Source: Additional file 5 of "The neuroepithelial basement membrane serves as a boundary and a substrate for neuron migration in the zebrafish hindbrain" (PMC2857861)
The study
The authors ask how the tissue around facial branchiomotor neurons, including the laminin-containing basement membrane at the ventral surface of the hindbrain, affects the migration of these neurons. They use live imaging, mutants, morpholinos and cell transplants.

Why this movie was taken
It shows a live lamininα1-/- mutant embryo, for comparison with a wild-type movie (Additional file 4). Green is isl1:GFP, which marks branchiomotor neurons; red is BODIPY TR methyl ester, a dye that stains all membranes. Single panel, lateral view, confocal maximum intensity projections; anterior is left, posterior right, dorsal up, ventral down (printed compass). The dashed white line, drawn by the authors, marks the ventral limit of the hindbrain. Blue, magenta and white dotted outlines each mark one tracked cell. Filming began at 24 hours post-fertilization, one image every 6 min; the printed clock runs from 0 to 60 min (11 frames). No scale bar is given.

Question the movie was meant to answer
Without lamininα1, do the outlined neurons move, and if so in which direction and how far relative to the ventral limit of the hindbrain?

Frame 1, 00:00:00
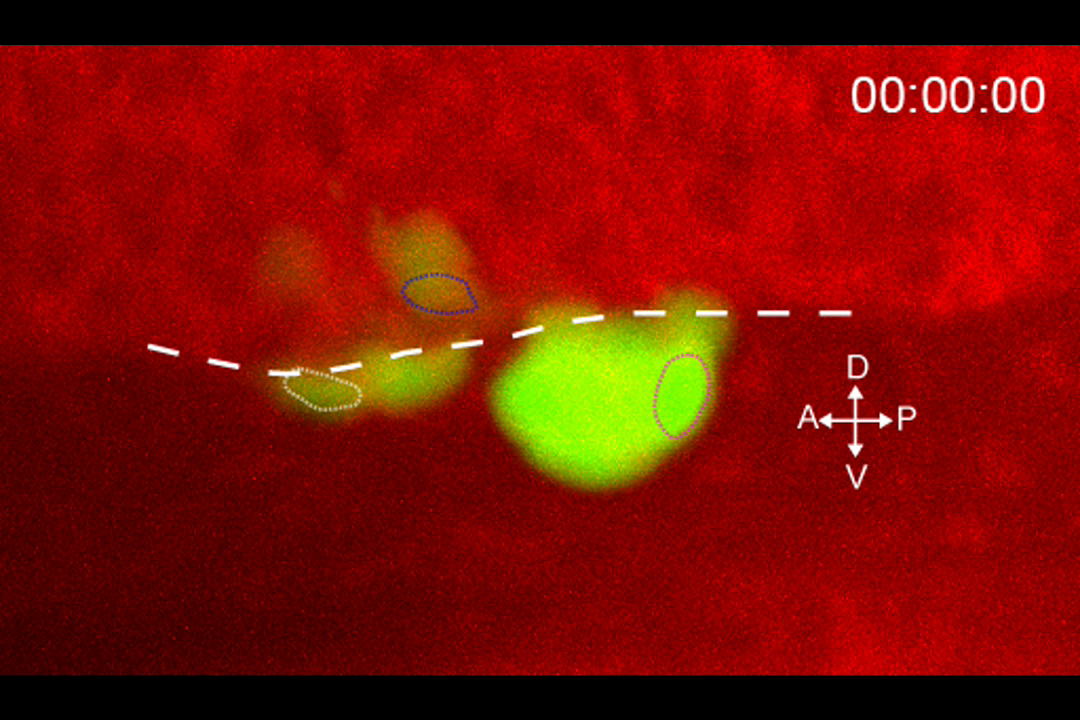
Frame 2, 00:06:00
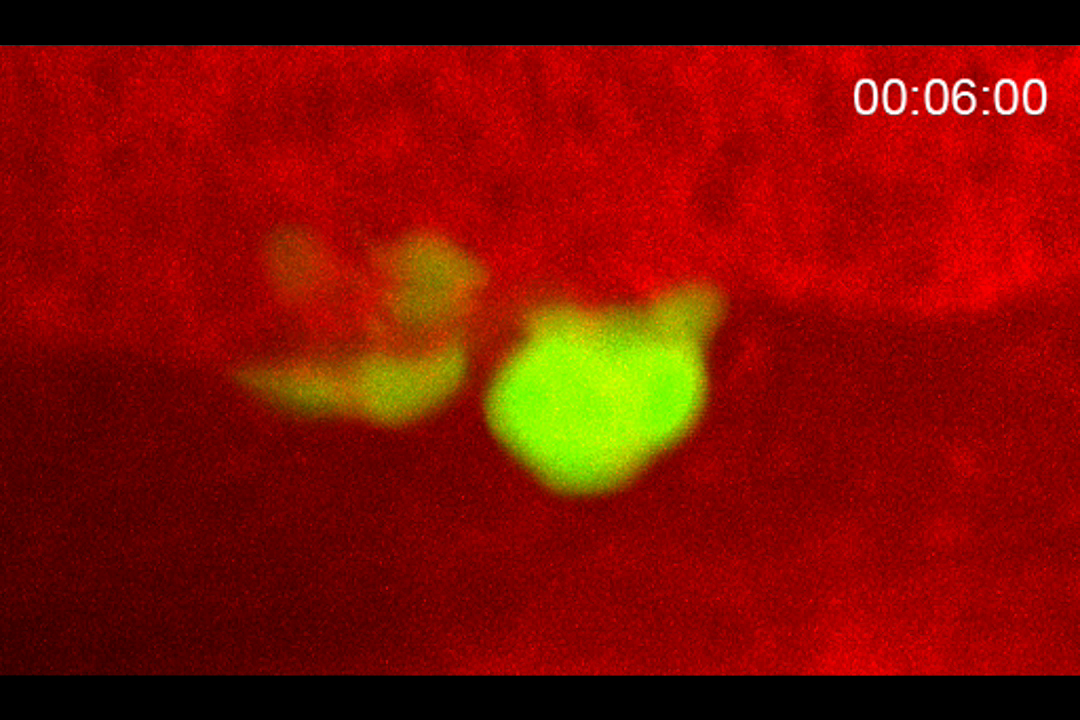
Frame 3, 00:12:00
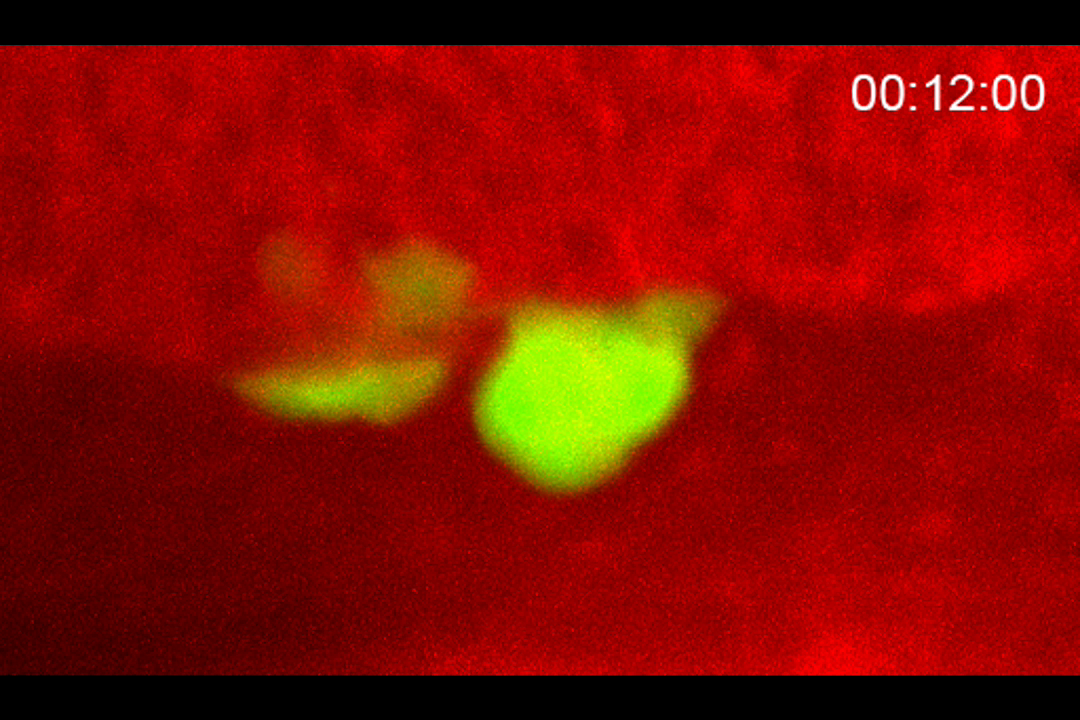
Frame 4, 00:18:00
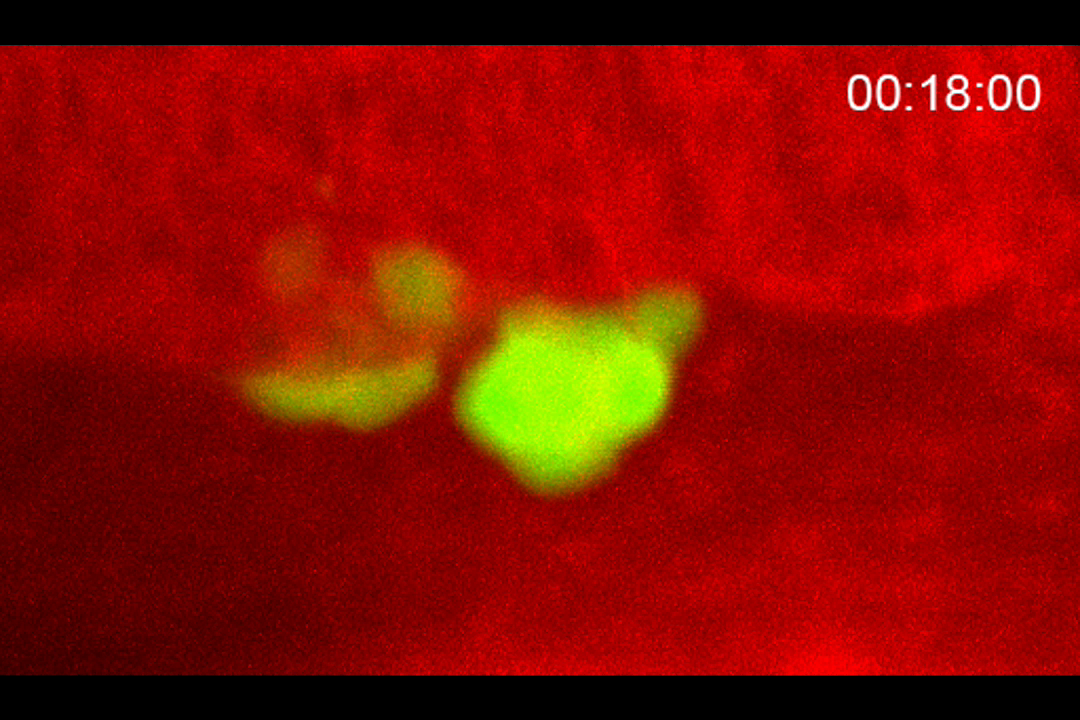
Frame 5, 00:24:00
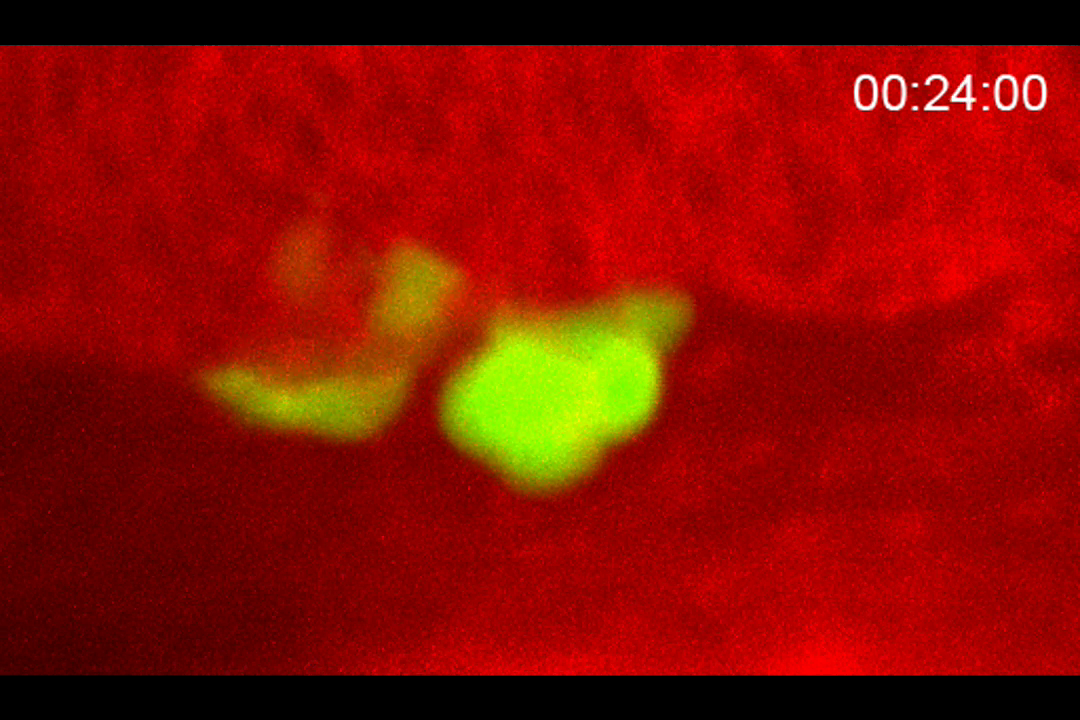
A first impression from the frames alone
A faint neuron still inside the neuroepithelium holds its place while the tissue drifts anteriorly, a net posterior displacement relative to the hindbrain. Seen: this cell stays at nearly the same place in the field for the whole hour, while the packed mass and the BODIPY-stained hindbrain drift anteriorly by a little over one tracked-outline length. The blue-outlined neuron, also inside, moves only about half as far as the mass, so it lags too. Relative to the tissue, the faint cell has therefore gone posteriorly by roughly one outline length, more than any outlined neuron. The notes report no clear posterior progress because they followed only the outlined cells, the mass and the dorsal-posterior lobe. Inference: neurons that remain inside the mutant neuroepithelium may keep some of the normal posterior bias, with directed movement lost mainly after exit. Caveats: the cell is dim, changes shape (rounded at first, dorsoventrally elongated at 30 and 54-60 min), and may not be one cell throughout. Tissue at its depth may also drift less.

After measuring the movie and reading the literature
Faint mutant neuron lags behind the drifting hindbrain
In one zebrafish embryo lacking laminin alpha-1, one dim motor-neuron signal inside the hindbrain ends an hour almost where it began on screen while the tissue slides forward by about one cell width, but the movie cannot show that it is the same cell throughout or that it crawled.

The decisive tests cannot be run: there is no z-stack, no second mutant movie and no way to prove that one cell is followed. What follows concerns one faint signal in one embryo.

Facial branchiomotor neurons normally start by moving slowly down and back inside the hindbrain, then speed up on touching the laminin-containing membrane beneath it. In the laminin alpha-1 mutant many leave the hindbrain and stall. The first reader proposed that a dim neuron still inside keeps moving back.

The net geometry is seen. The dim signal is present in 11 of 11 frames and ends within 3 px of its start by two trackers. Hindbrain membrane texture drifts anteriorly about 80 px: boxes give -64 to -94 px, and a lag test just above the cell leaves no stationary component. Relative to tissue the dim signal gains about one cell width and the blue-outlined inside neuron about half of one (2 of 2 inside lag). None of 4 structures at or outside the boundary lags posteriorly, though two belong to the same mass. Wild type shows similar drift; the analysis recovers its fast neuron, while its most anterior cell shows no lag.

Several measurements go against a steady single cell. In frames 6-9 the signal drifts anteriorly with the tissue, then jumps back 18-31 px in one interval while changing shape. GFP in its box rises in frames 7-9 and then falls, and a nearby process shifts. Before the jump the gain is about half a cell. Profile fits did not tell one cell from two. Drift differs about twofold between regions, and texture beneath the cell is ambiguous, so slower drift at greater depth stays possible.

My preferred account, at 45%, is the ordinary slow phase continuing in the mutant. Cause is untested: active migration and passive anchoring would look the same. The idea that direction is lost only on exit is not established by two inside cells.

The paper nearly says this already. It reports that mutant neurons keep the polarity of the ventral phase and that it is the faster posterior phase that needs laminin (Figs 2 and 8). Figure 8B prints the dim cell in shifted crops where it visibly moves back, but text and legend ignore it. Fig 7 is fixed tissue. Other papers I opened place directional cues in the planar-polarised tissue and between neurons, without a laminin mutant in the passages read. Left as new is one drift-corrected displacement, worth checking only with registered z-stacks from several mutants.

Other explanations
(1) Two or more dim cells, or a cell and a process, take turns at one spot. For: jump with shape change at frames 9-10, process shift at 6-7, transient GFP rise in 7-9. Against: frame-to-frame template match stays 0.92-0.97; smooth position in frames 1-6 while tissue moved about 40 px. About 30%. (2) Depth-dependent drift or parallax: the dim signal is deeper or contralateral. For: drift is not rigid (hindbrain about -80, ventral boundary -116, sub-ventral region about -148); texture under the cell gives mixed best shifts, several near 0, though GFP bleed-through may contaminate. Against: no separate stationary peak just above it. About 20%. (3) Passive anchoring by axon or process while tissue slides past: not separable from active migration here; inside the 45%. (4) Repeated frames, digital registration or focus fault: all frames differ; BODIPY texture contrast falls from about 0.037 to 0.028, so some focus or stain change is possible. About 5%.

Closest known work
PMC2857861 (source, opened): nearest. Same slow ventro-posterior phase before laminin contact, measured in wild type, and mutant neurons said to retain ventral-phase polarity; left as new is only a drift-corrected posterior displacement of one faint signal inside one lama1 mutant hindbrain. PMC4798406 (opened, keyword passages): PCP signalling in r4 tissue and in the neurons is needed to leave r4, a possible direction cue other than laminin; no laminin mutant in passages read. PMC5055392 (opened, keyword passages): Cadherin-2 loss leaves neurons motile but non-directional; different gene. PMC9845735 (not opened, search abstract only): Celsr1 loss lets mouse neurons move rostrally. Source refs 33 and 34 (Paulus; Sittaramane), which according to the source described the lama1 defect as a posterior-migration defect, were not found by search and not read.

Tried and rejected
24-min template matching on small boxes: false matches, too noisy. One followed box failed (+30 px), discarded. Texture under the cell as same-depth reference: inconclusive. One- versus two-Gaussian profile fits for cell number: inconclusive. Automatic outline centres: some merge with the dashed line, so ranges given. Stationary hindbrain tissue near the cell: rejected, no zero-shift peak at lag 3. Drift special to the mutant: rejected, wild type drifts too. Literature searches found no closer case. First script failed on a missing module.

